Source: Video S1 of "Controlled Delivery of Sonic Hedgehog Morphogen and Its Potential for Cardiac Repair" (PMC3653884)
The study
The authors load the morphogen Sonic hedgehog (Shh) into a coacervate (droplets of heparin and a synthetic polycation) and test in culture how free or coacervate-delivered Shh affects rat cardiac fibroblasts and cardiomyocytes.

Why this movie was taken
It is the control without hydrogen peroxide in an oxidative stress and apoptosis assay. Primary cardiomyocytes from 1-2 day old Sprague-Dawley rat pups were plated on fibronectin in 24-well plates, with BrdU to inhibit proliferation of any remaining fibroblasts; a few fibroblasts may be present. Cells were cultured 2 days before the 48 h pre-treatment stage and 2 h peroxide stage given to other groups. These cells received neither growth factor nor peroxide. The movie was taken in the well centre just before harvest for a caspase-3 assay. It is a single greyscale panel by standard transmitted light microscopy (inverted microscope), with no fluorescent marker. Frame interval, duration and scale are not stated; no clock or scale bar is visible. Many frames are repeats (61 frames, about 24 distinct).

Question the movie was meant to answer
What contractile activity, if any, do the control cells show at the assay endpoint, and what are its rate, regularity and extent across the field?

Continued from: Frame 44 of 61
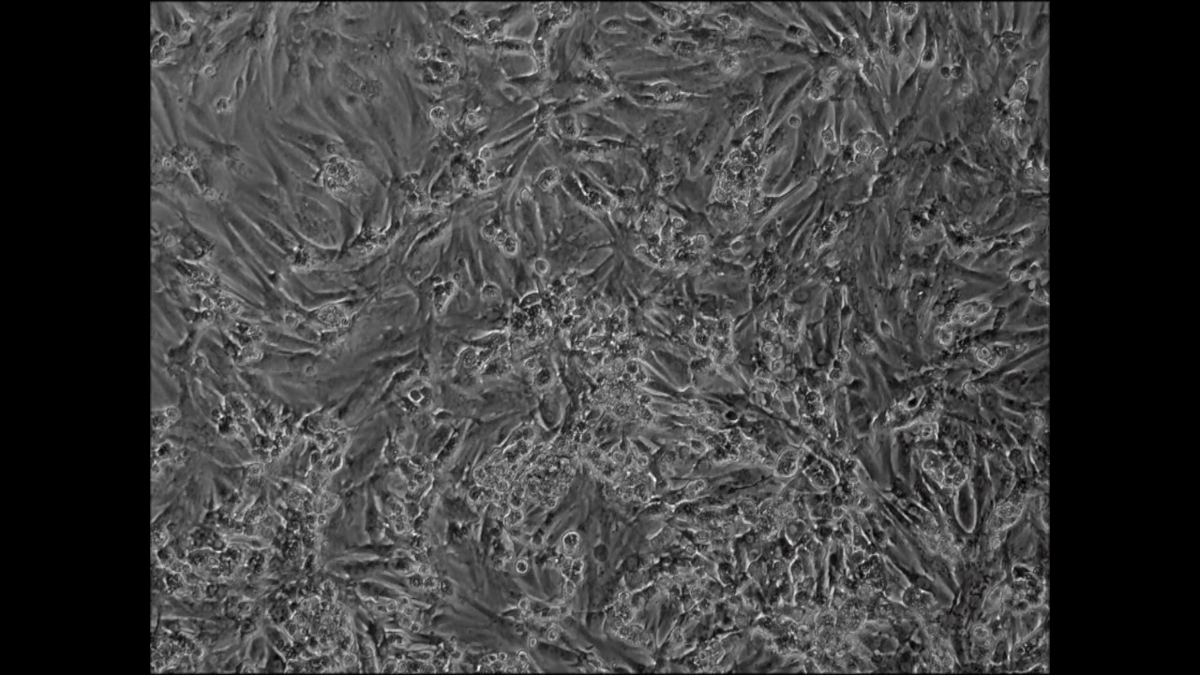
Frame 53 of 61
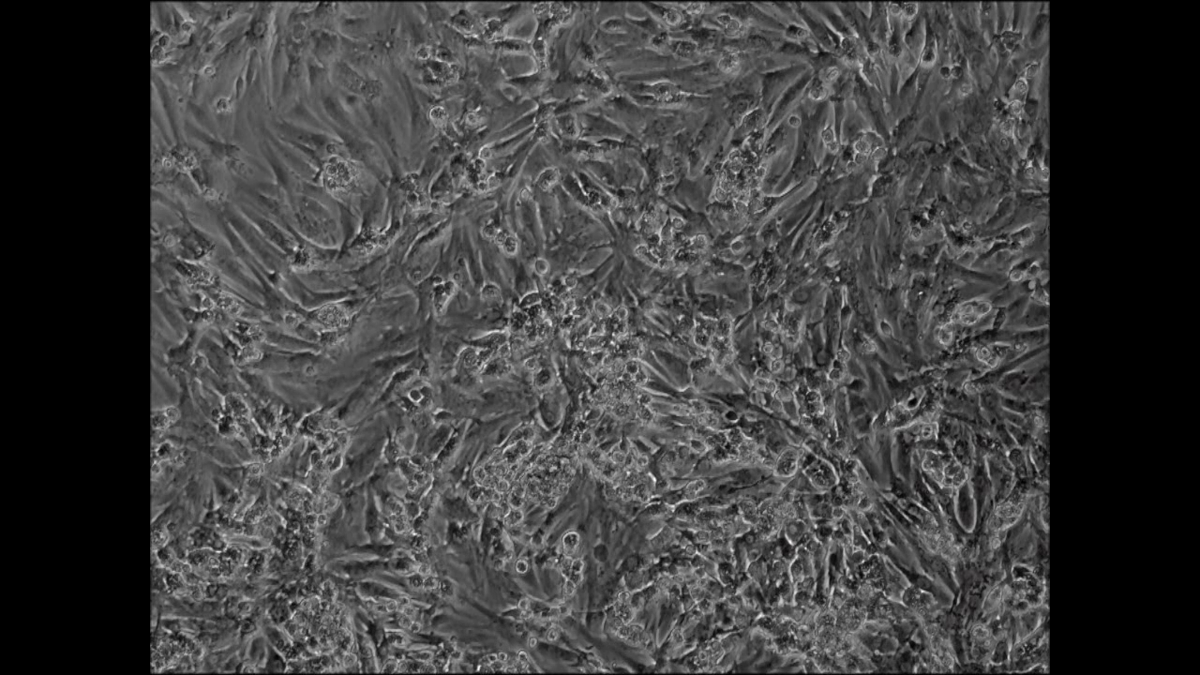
The myocyte sheet rests between beats. The oval pair, the dark-centred cell and the fan of spindles hold their spacing throughout, and the rest is as quiet as the one around frames 14 to 23, with no small extra twitch in any visible patch. After a complete beat, this stillness is most simply diastole, during which the leading cells depolarise slowly toward their next action potential.

The absence of stray movement suggests that neighbouring patches do not fire on their own in the pause, as poorly coupled or calcium-overloaded myocytes can do. Electrical or calcium events too weak to move the cells would be missed.

No cell visibly starts to bleb, shrink or detach, so the frames catch no new apoptotic-looking change. The rounded cells present from the start could have died earlier, and caspase-3 activity cannot be read from their shape.

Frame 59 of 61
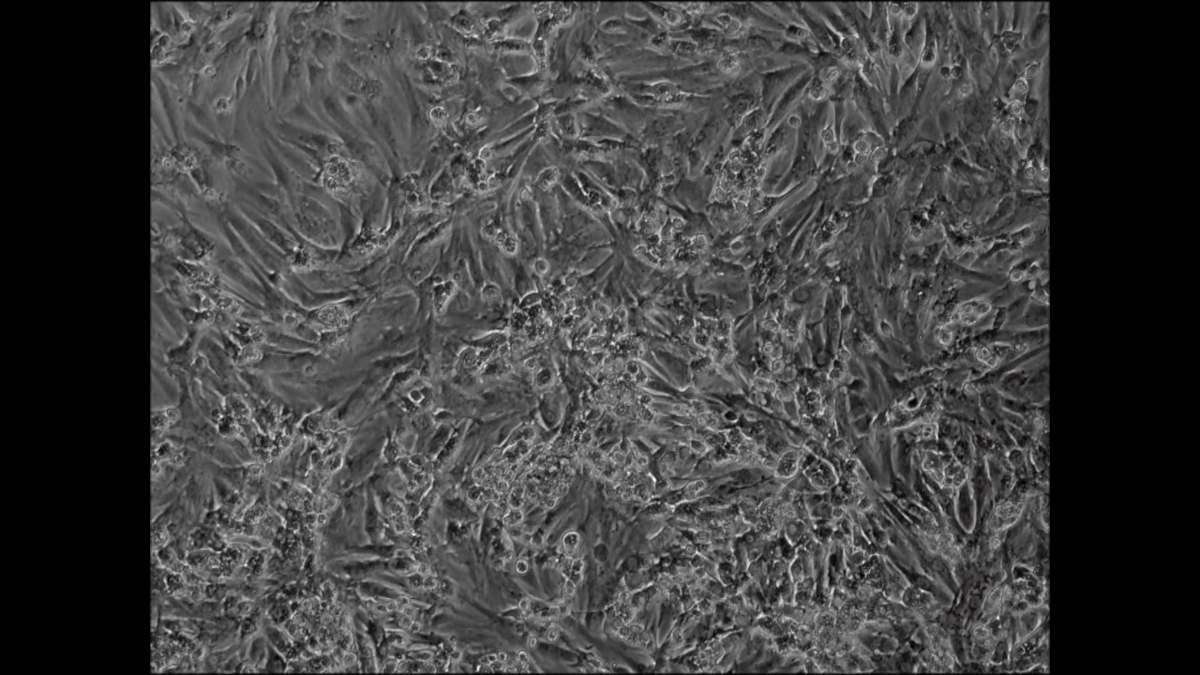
The myocytes start another contraction. They are still at rest at frame 56, and by frame 59 the sheet has reached about four-fifths of the displacement seen at the previous peak. The oval pair is again drawn together by a little over 2%, the dark-centred cell is pulled away from it and the fan of spindles shifts along the same axis as before. The packed cells beneath the pair move with the rest of the sheet.

The pattern of movement nearly repeats that of the previous beat, place by place, and the densely clustered part again leads the sparser part. A repeated pattern and order fit the same coupled network being excited along a similar route, most simply from one persistent pacemaker region, perhaps outside the field; line-by-line camera readout could also produce a constant lead. The previous contraction began between frames 23 and 26, so the two starts lie about 31 frames apart, close to the 32 frames separating the first two relaxations. The rhythm is therefore regular over the little that was recorded. A rate per minute still needs the missing time base.

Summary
Neonatal rat cardiomyocytes normally beat when a pacemaker depolarisation opens L-type calcium channels, calcium release activates the sarcomeres and gap junctions pass excitation to neighbours. Here the cells form a nearly confluent, attached sheet of aligned bundles, granular clusters and thin flat areas that may include fibroblasts, and this sheet beats spontaneously, with a very small excursion that is easily missed by eye.

The movie opens with the cells contracted. They relax by about frame 11 and rest until frame 23. A full beat follows: shortening begins between frames 23 and 26, peaks around frame 32 and is over by about frame 44. After a second rest, a third contraction is under way at frame 59. At the peak the oval pair stands nearly 3% closer than at rest, while the length between it and the dark-centred cell is stretched by about 2.5%, because the anchored cells pull on one another. Each relaxation is complete, so there is no contracture, and no cell visibly blebs, newly rounds up or detaches.

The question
The control cells beat. Extent: the contraction is coordinated and reaches nearly the whole field; about three-fifths of the area moves measurably at the peak, and thin, sparse areas move least. Regularity: two successive cycles last about 32 and 31 frames of the file, equal within the sampling, and the movement pattern is nearly the same in each beat. That is regular, but over only one complete beat and two partial ones. Rate: one beat per 31 to 32 file frames, with the sheet more than half contracted for about a third of the cycle. An absolute rate needs the frame interval. If the file ran in real time at about 30 frames per second, which is an assumption, the rate would be roughly one per second. In other neonatal rat cultures rates of about 1 per second on glass after 48 h (PMC4452796) and 129 per minute (PMC3440323) are reported. The same measurement finds no beat in this study's two companion movies of Shh-pretreated cells given peroxide, but these are single short fields and do not establish the cause.

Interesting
1. The densely clustered part leads and the sparser part lags in both recorded contraction onsets. This could be excitation spreading from one pacemaker side, or line-by-line camera readout. I am confident of the order, less so of its cause. Fast calcium or voltage imaging of the whole well, or rotating the dish on the stage, would separate them.

2. Shortening and stretching lie side by side, with little net change in area. Stronger myocytes may be stretching weaker ones or fibroblasts, while rigid adhesion limits all of them. I am confident of the small motion, not of the force behind it. Traction force microscopy with troponin and vimentin staining would test this.

3. The sheet beats and relaxes fully although rounded cells are present. Those cells may be baseline death or loosely attached debris, and too few to break coupling. Their identity is uncertain. Staining for cleaved caspase-3 and connexin-43 after recording the beat would show whether dying cells sit at gaps in conduction.

